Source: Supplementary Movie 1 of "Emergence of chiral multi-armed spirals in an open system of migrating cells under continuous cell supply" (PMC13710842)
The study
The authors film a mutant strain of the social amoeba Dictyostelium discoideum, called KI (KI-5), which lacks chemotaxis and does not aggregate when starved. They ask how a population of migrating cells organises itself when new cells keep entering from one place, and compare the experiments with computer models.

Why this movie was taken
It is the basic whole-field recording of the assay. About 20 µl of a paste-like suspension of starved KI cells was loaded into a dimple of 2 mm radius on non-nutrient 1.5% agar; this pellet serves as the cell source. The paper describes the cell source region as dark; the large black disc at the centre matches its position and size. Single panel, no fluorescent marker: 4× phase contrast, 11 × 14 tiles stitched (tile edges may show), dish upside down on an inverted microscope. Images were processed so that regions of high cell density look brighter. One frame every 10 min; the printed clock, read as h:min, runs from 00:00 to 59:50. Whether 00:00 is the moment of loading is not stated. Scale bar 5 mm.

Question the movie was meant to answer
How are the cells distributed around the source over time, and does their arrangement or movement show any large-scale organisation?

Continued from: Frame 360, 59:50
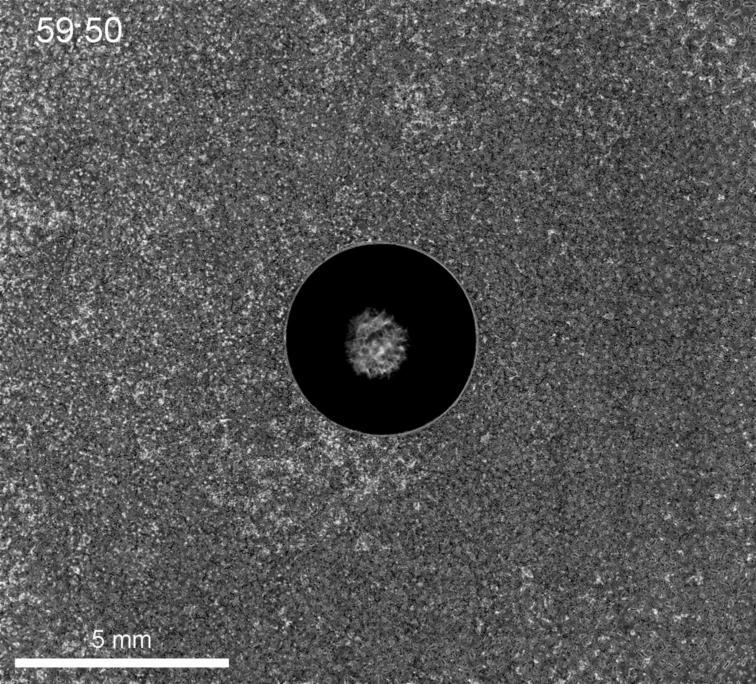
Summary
Starved KI amoebae crawl out of a central reservoir, and newcomers keep replacing those that leave. In the first hours, lobes and loose clumps spread, merge into a sheet and begin to drift clockwise, as displayed, from about 00:30. Scattered cells cross the agar early, reaching the left edge at about 6 h; dense cover arrives there only at about 19-20 h. The dense sheet meanwhile stalls near 1.6 mm outside the rim from about 3 to 9 h. Its margin circles clockwise at 25-30 µm/min, while ridges piled against the rim creep counterclockwise at up to about 10 µm/min.

From about 10 to 17 h the sheet widens to 3 mm, and from 16 h its margin frays into curved bands with one handedness. At 21:40-40:50 these travel broadside at about 20-22 µm/min, about 1-1.3 mm apart, as the sheet shrinks. Contact following probably aligns cells within bands, with newcomers renewing their inner ends. By 40:50 the bands are fragmenting, and arms are readable until about 47-48 h. A patch still travels clockwise at about 19 µm/min until 56:00, but an uneven, increasingly static scatter lasts until 59:50. Falling inflow fits this decline, but ageing or weaker contact following could also explain it. Single-cell motion is never resolved.

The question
The movie answers the descriptive question clearly and the mechanism only partly. Cells pass from a dense rotating ring with a dilute surround (by 10:40) to a many-armed spiral of dense bands and sparse lanes (21:40, 30:40, still readable at 40:50), then to a nearly even cover (51:40-59:50). Arms bend counterclockwise going outward, and their outward broadside travel turns the spiral clockwise, the sense the sheet's margin already had. The spiral is therefore a moving, large-scale order in cells that lack chemotaxis, and rotation of the sheet precedes it by many hours. The movie does not show whether individual cells move with the bands, though in other KI layers cells inside a band do (PMC7213982). Nor does it show whether handedness is built in or sustained inflow is required: it is one dish, without tracking or a supply control. In the authors' model with decaying supply (Supplementary Movie 7), the spiral also fades to a scatter, so falling supply could suffice.

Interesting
1. All arms share the handedness of the earlier margin drift. A slight turning bias of single cells, amplified by alignment, may set it. I am sure of the handedness, unsure of its origin. In the low-density companion movie (Supplementary Movie 3), cells and clusters crawl near 20 µm/min with at most a weak counterclockwise turning of about 2° per minute; single cells alone show no resolved bias, and the viewing side may differ. Count the sense across many dishes, and track many isolated cells.

2. The piled ridges at the rim move against the margin of the sheet for hours. They may be stacked cells carried or turning the other way, or a pattern that travels through them. I am confident of the opposite drift, not of its cause. Track sparse labelled cells at different depths near the rim.

3. Cells split into early scouts and a late dense population. Scouts reach the left edge about 13 h before dense cover, at a net speed near 19 µm/min, so they move quite straight. They may simply be free of neighbours, or a distinct subpopulation. I am confident of the split, not the cause. Collect scouts, mix them with labelled sheet cells and reload them.

4. From about 38 h a growing share of the texture stays put for an hour or more, in every region examined. Motility may be failing, or cells may be sticking together or dying. Confidence is moderate, since fixed background adds to it as contrast falls. Track sparsely labelled cells with a viability dye, and add fresh cells late.

